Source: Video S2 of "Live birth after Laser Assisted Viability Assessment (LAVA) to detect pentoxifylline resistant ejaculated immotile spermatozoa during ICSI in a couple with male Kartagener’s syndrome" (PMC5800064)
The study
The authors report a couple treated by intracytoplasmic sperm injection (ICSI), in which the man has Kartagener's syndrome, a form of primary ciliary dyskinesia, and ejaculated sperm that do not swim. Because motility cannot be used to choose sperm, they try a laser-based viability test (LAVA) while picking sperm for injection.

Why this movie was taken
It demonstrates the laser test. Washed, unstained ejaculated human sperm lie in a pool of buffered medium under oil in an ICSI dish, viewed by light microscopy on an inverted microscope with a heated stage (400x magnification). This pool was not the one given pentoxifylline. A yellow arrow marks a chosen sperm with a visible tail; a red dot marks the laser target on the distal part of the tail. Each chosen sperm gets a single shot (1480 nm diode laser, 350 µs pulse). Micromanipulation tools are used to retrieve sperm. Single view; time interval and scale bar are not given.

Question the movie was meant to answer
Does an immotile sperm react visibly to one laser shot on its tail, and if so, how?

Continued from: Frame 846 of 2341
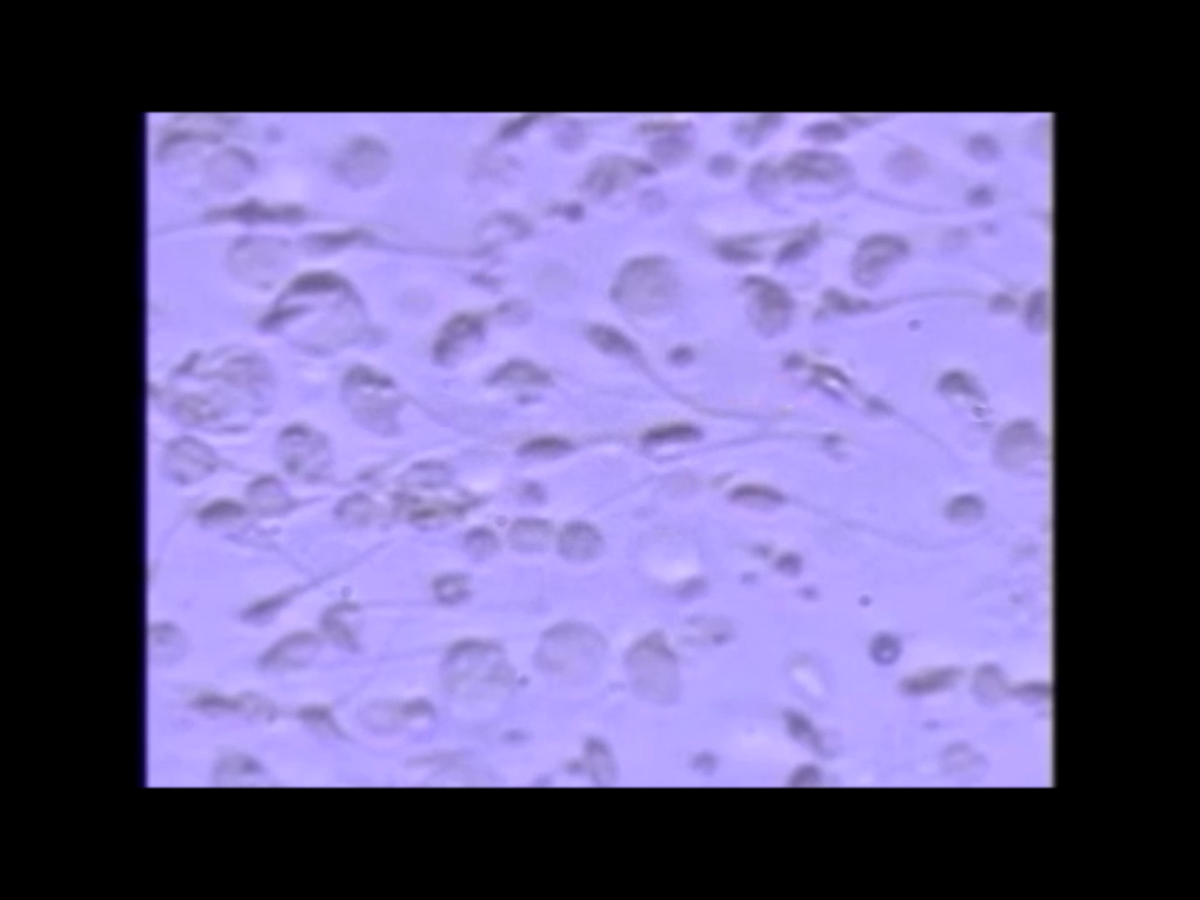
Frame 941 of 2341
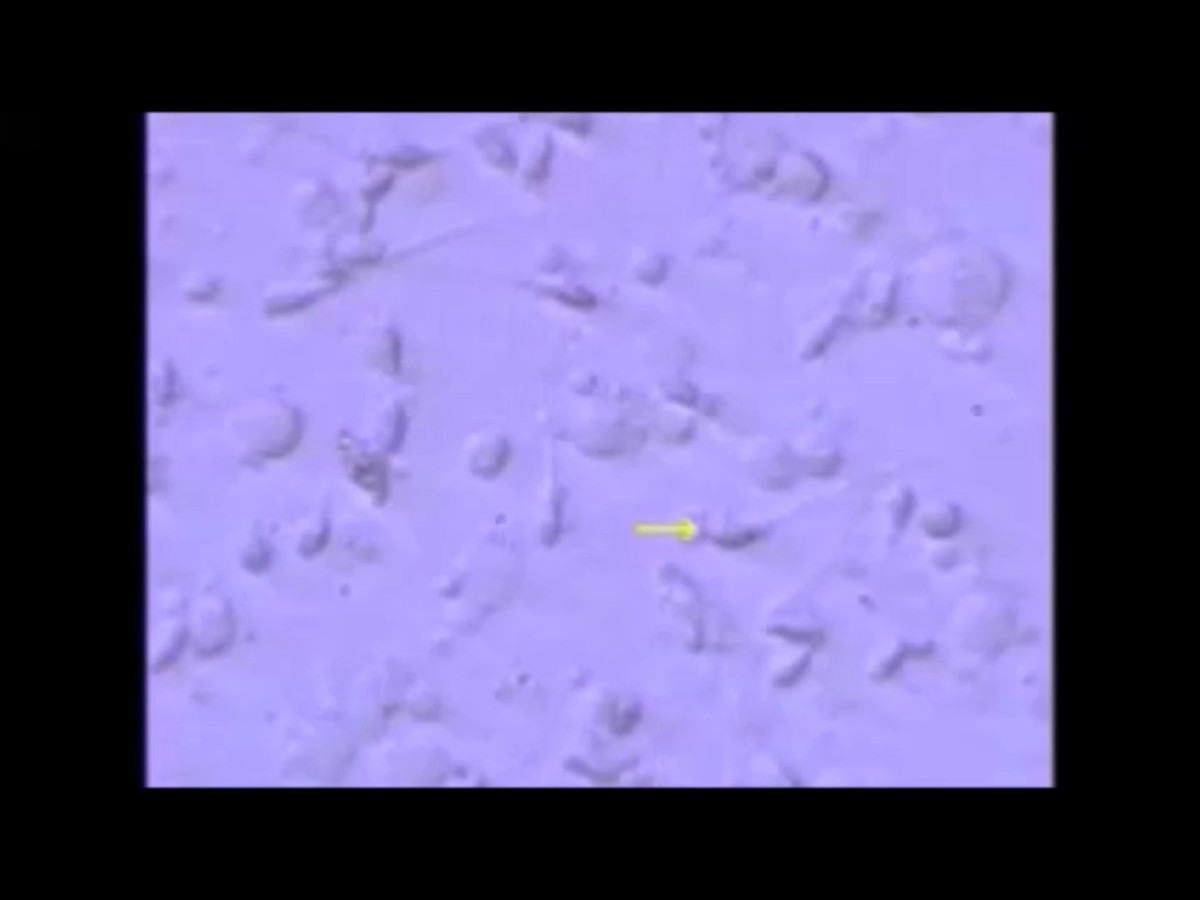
Another sperm was tested between these views, and its tail bows while its head is drawn tailward. The cell first holds still, its thin tail running almost straight past a neighbouring sperm toward a large round cell. The target then appears far along the tail. In that same view the head has started to move, and over about a dozen frames it shifts roughly half a head length tailward, swings level and stays put. The straight tail is no longer on its old line; a strand now curves in a shallow arc past the targeted spot and persists to the end of the clip. It is probably the same tail, because a neighbour's fainter curved tail below it was already there and stays. Adjacent round cells and the touching sperm do not follow, so bulk flow is unlikely.

The first sperm with a clear loop also had its head pulled tailward, so the same process may be at work: water and ions entering through heated membrane, or residual dynein bending the axoneme. The change of tail shape makes this moderate support for viability, but no coil is confirmed, and recoil of a tail held at its tip could also bow it.

The newly arrowed sperm, in a sparser field, is probably at baseline, its faint tail running obliquely away, with no target or curl visible.

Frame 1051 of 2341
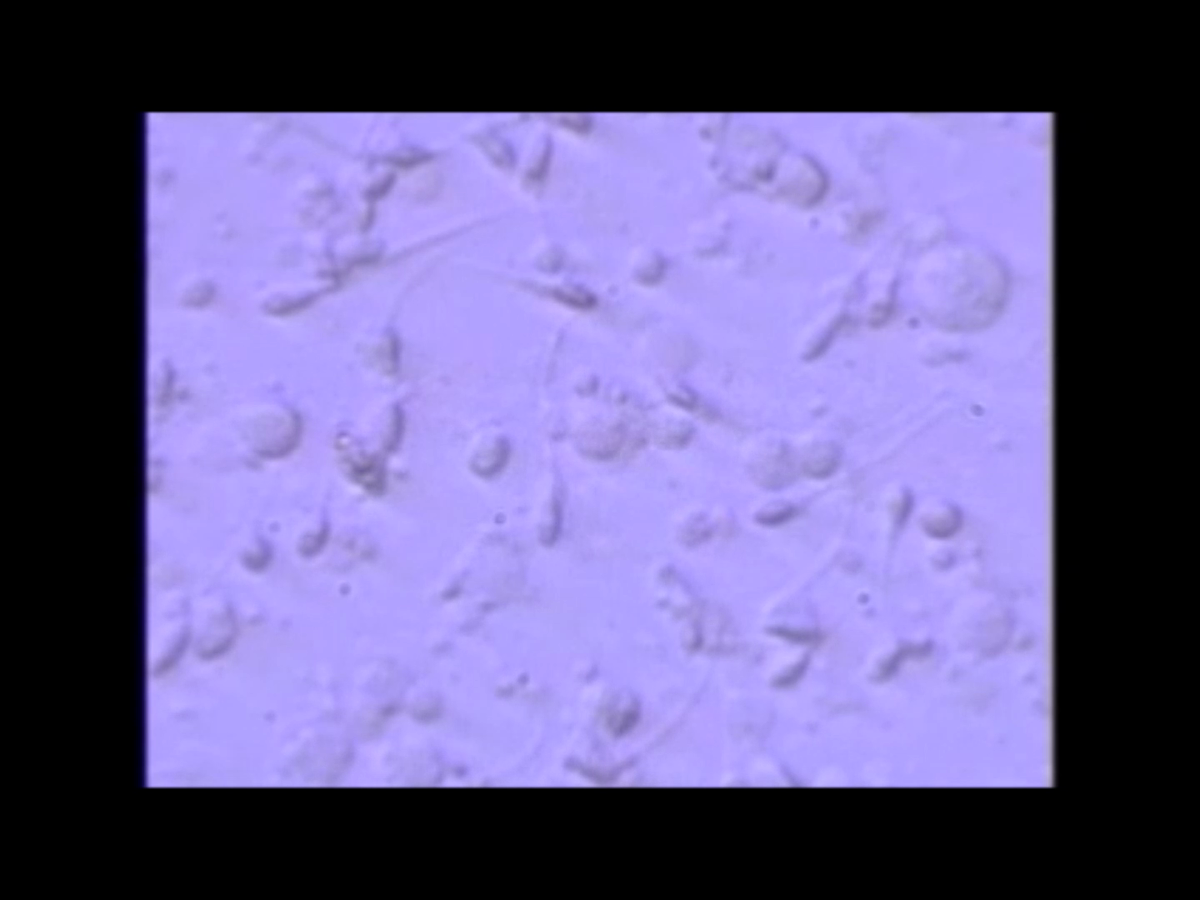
The arrowed sperm jumps toward its own tail as the laser targets it, and then slowly straightens. It first holds still beside a granular round cell, its tail extended. The target appears well along the tail, and by four frames later the head has jumped more than half a head length tailward and left the granular cell behind. Over the following frames the head, at first tilted against the tail, turns gradually into line with it, and the tail ends up running more steeply than before. Neighbouring cells stay put, so bulk flow is unlikely.

This again is a head drawn tailward, as expected if water and ions entering a heated tail, or residual dynein, bend or shorten it, and the stillness before the target ties the jump to the laser. But the tail afterward looks long and fairly straight. Two nearly parallel strands far along it could be a narrow hairpin or another sperm's tail lying alongside. Release from the granular cell followed by elastic recoil would also fit the quick jump and slow settling. Viability is supported moderately, not proven.

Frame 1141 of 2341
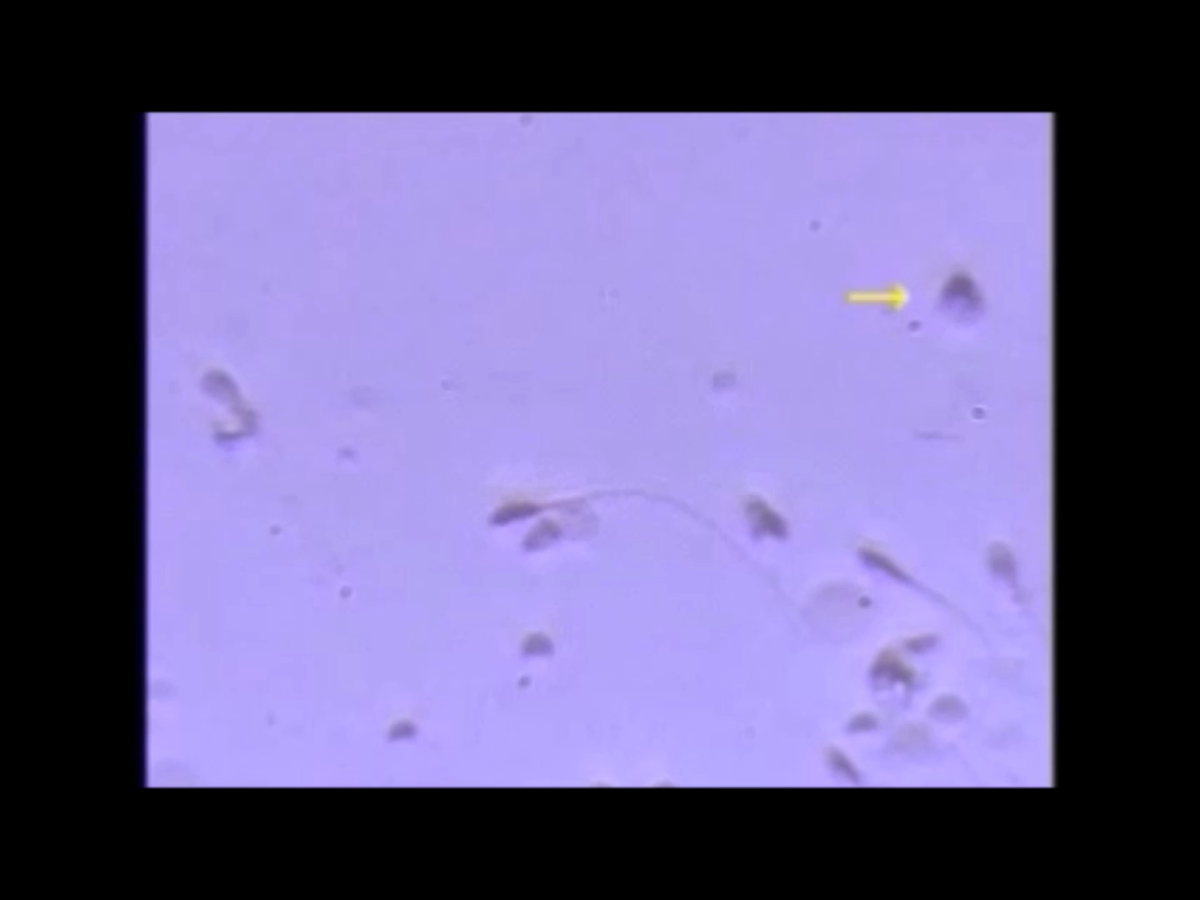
The clip has moved to a different, sparser field, where the arrowed sperm's tail snaps out of view beside its head as soon as the laser targets it, a more tail-centred change than in the last few tests. At baseline the tail runs obliquely from a broad-looking head, and its faint far part already sweeps back in a wide arc, a resting shape that holds until the shot. The target appears near the end of that arc, far from the DNA. Four frames later the whole extended tail has gone from its old course and the head has rolled into a compact dome. Little changes after that, apart from a short strand lying crosswise where none lay before, probably part of the same tail.

Neighbouring sperm keep their positions and tail shapes, so pool flow is unlikely. Water and ions entering heated membrane, or residual dynein, could have bent the tail until it folded or tilted out of focus, rolling the head. That favours viability, and the timing links it closely to the laser, but no coil is visible. Recoil of a held tail, or a severed tail leaving the strand as a fragment, remains possible.

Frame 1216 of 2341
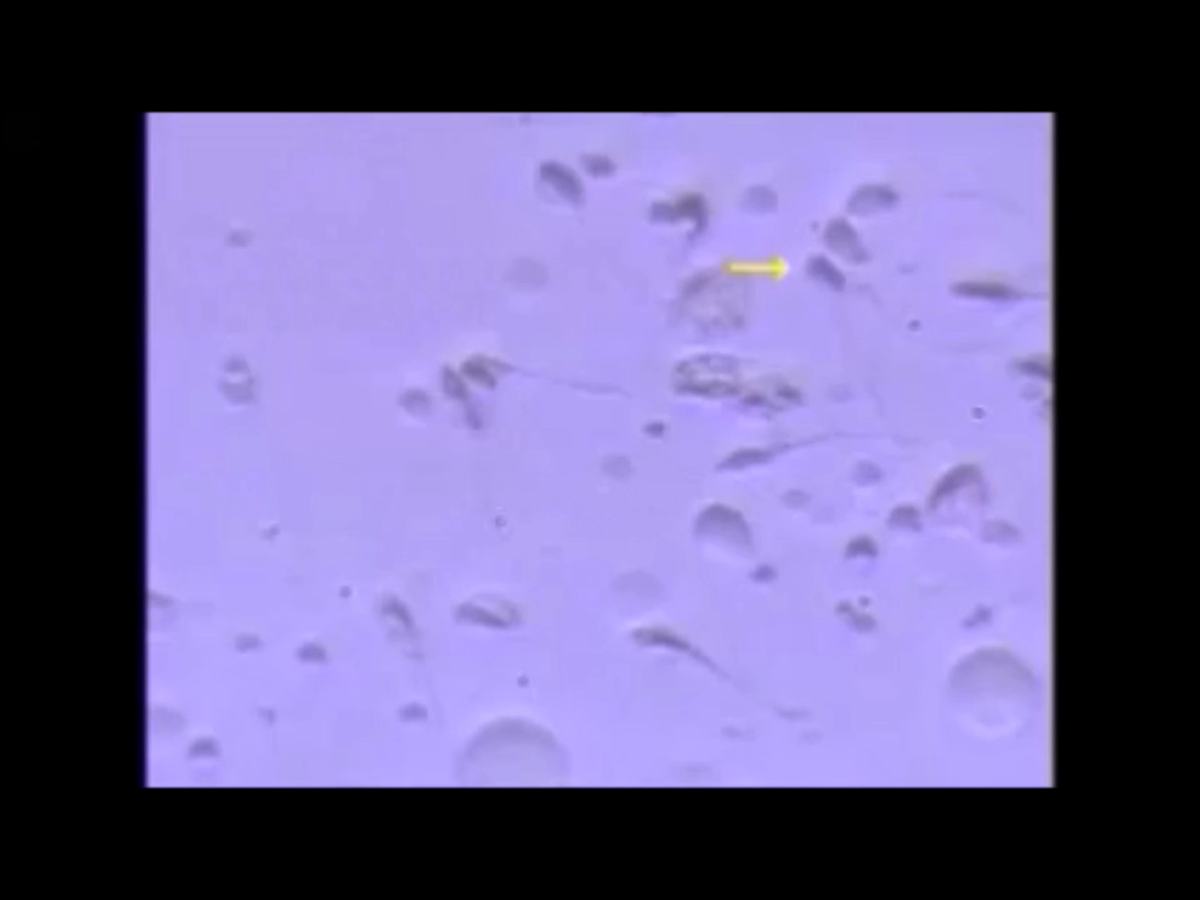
The tested sperm's tail bends and its head is reeled in, but slowly and without a visible target, so support for viability is moderate. This is a new cell, and its tail first ran almost straight from a head resting against a round cell. Over roughly thirty frames the tail bowed, the head tilted and moved between one and a half and two head lengths tailward, and it ended turned steeply with no extended tail visible. Little changed after that.

The adjoining round cell and the cell beside it were dragged the same way, while another sperm came into view from the tail side, moving in the opposite direction with a strand leading back toward the tested cell. More distant cells largely kept their places. Such local convergence fits a tail pulling on sticky or tangled neighbours better than uniform flow, although local currents or recoil of tangled tails remain possible. Water entry through heated membrane or residual dynein could supply the pull, but no shot or clear coil is seen.

The view has now moved to another crowded field, where the arrowed sperm's faint tail runs obliquely away, probably at baseline.

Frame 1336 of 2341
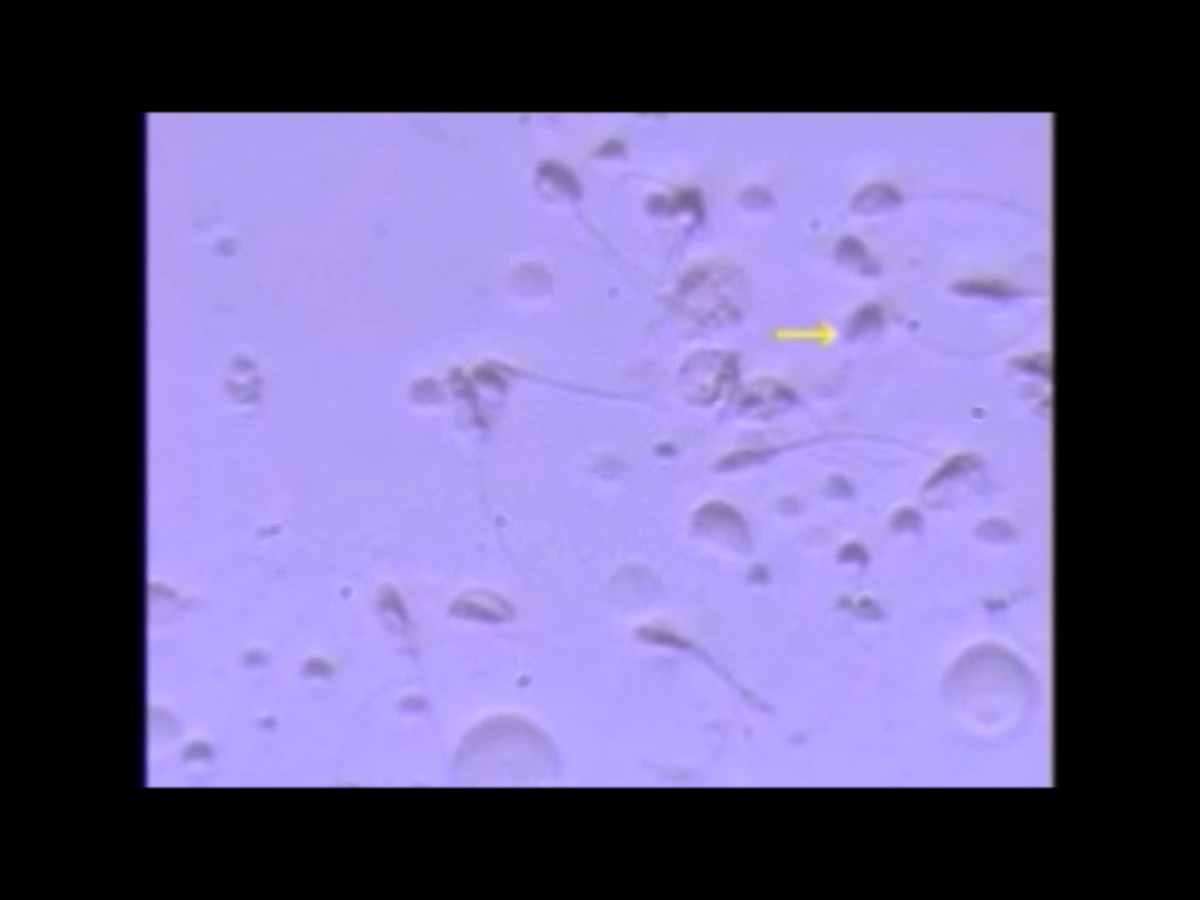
The tested sperm responds as soon as its distal tail is targeted. The cell first holds still against its neighbour, its long tail running obliquely to a point where it crosses or nearly meets another sperm's tail, and the target appears there, far from the head's DNA. Four frames later the head has moved more than half a head length and the tail, straight before, hangs from it in a new direction. The head goes on sliding, to about one and a half head lengths in all over some twenty-five frames, while the tail fades from view. It then turns more slowly, to roughly a right angle from its start. The touching cell stays behind, so bulk flow is unlikely.

A fast pull followed by slower sliding and turning fits a tail bending or coiling as water and ions enter, or as residual dynein acts. This favours viability, but recoil or tail severing remains possible without a visible coil.

The crossing sperm keeps its gently curved tail; whether it was heated is unknown, so it is no proven dead control. A granular cell nearby also rounds and folds late, perhaps by rolling.

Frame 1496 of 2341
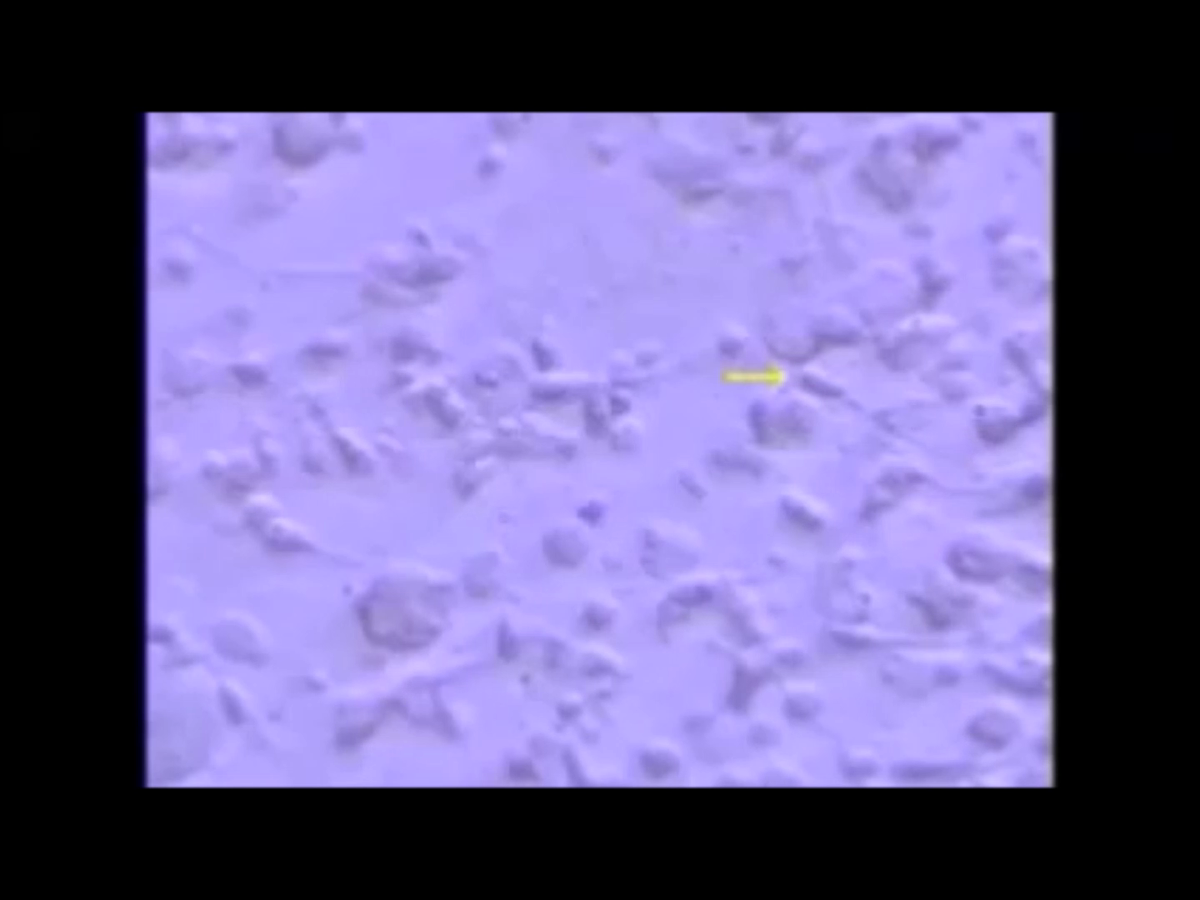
Two more sperm were tested between these views, and both move in the very view that shows the laser target on the far tail, having been still before. In the first, the head shifts most of a head length tailward over about a dozen frames and turns steeper, then holds, while its long tail stays traceable and ends in a gentle curve. Nearby cells keep their places. A pull from the bending tail fits, but so does recoil, so this is moderate-to-weak support for viability.

In the second sperm the tail is already sharply folded before the shot: it runs back from the head to an acute turn, and a long limb leaves from there in nearly the opposite direction. The target lies at the end of that limb, so the limb is probably the same tail. At the target the head swings about half its length toward the outgoing limb, flattens its angle and separates from the round cell it had nearly touched, so the hairpin closes; it then stays that way. Other cells stay put. Water and ions entering heated membrane, or residual dynein, could tighten the bend, but the fold itself is a resting shape and no evidence of life.

The newly arrowed sperm, in a very crowded field, is probably at baseline, its tail running fairly straight toward neighbouring cells. Contact or entanglement there could make any later movement harder to interpret.

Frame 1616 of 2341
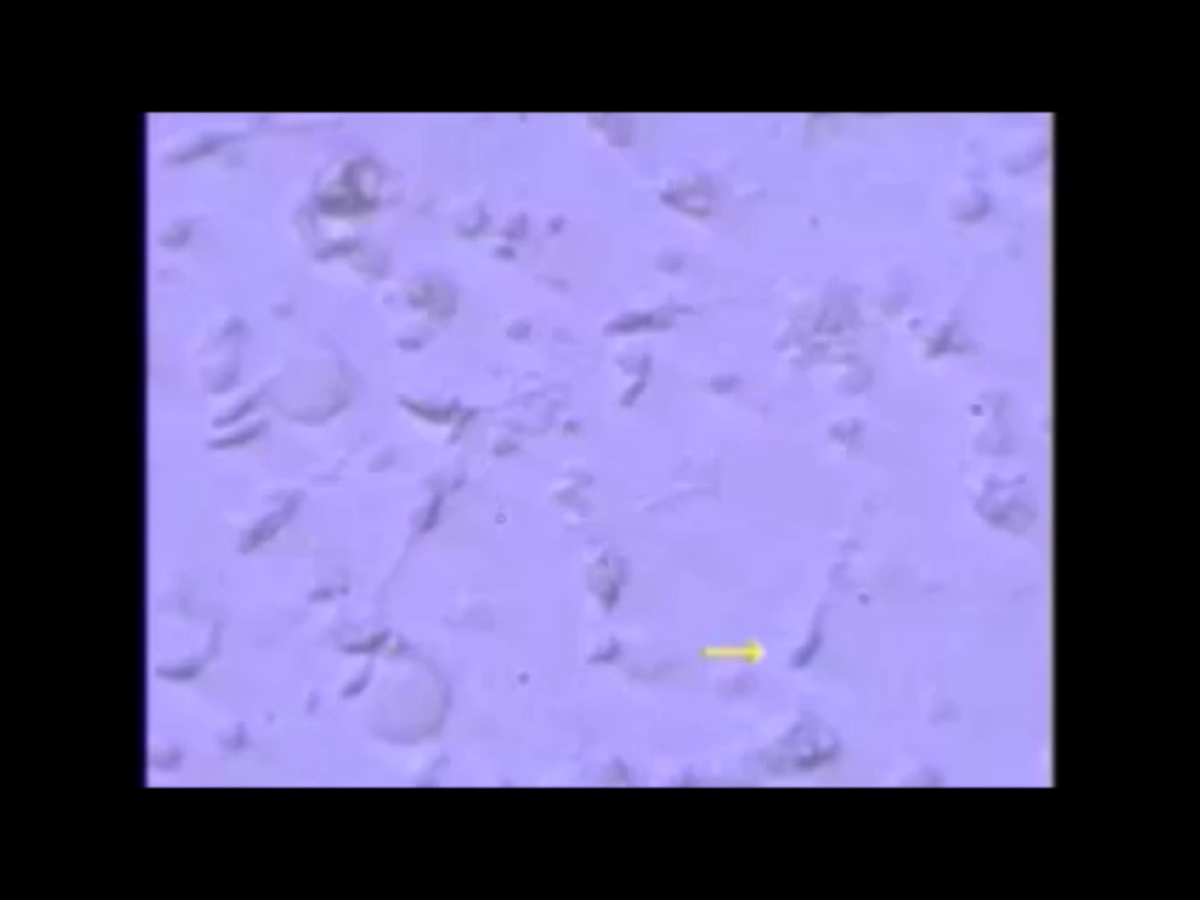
The tested sperm's head barely moves, but its tail does change, so this is a small response and no non-responder. The cell holds still with a long, straight tail running among crowded cells. Then, between one view and the next, the head pivots steeper and shifts well under half its length, and the outer half of the tail leaves its old line. A faint trace remains on that line, where the distal tail had lain, and probably marks the laser target. The near part of the tail stays extended and the new pose holds to the end of the clip, while the surrounding cells keep their places.

A distal tail that bends or folds out of focus, as water and ions enter or residual dynein acts, would give exactly a lost outer half with little pull on the head, perhaps because the cell is held by its neighbours. That is moderate support for viability. No coil is visible among the crowded cells, and recoil of a tail caught there could look similar.

A different sperm is now arrowed in a sparser field. It is probably at baseline, its tail extended from a slender head past a small body, with no distal curl evident.

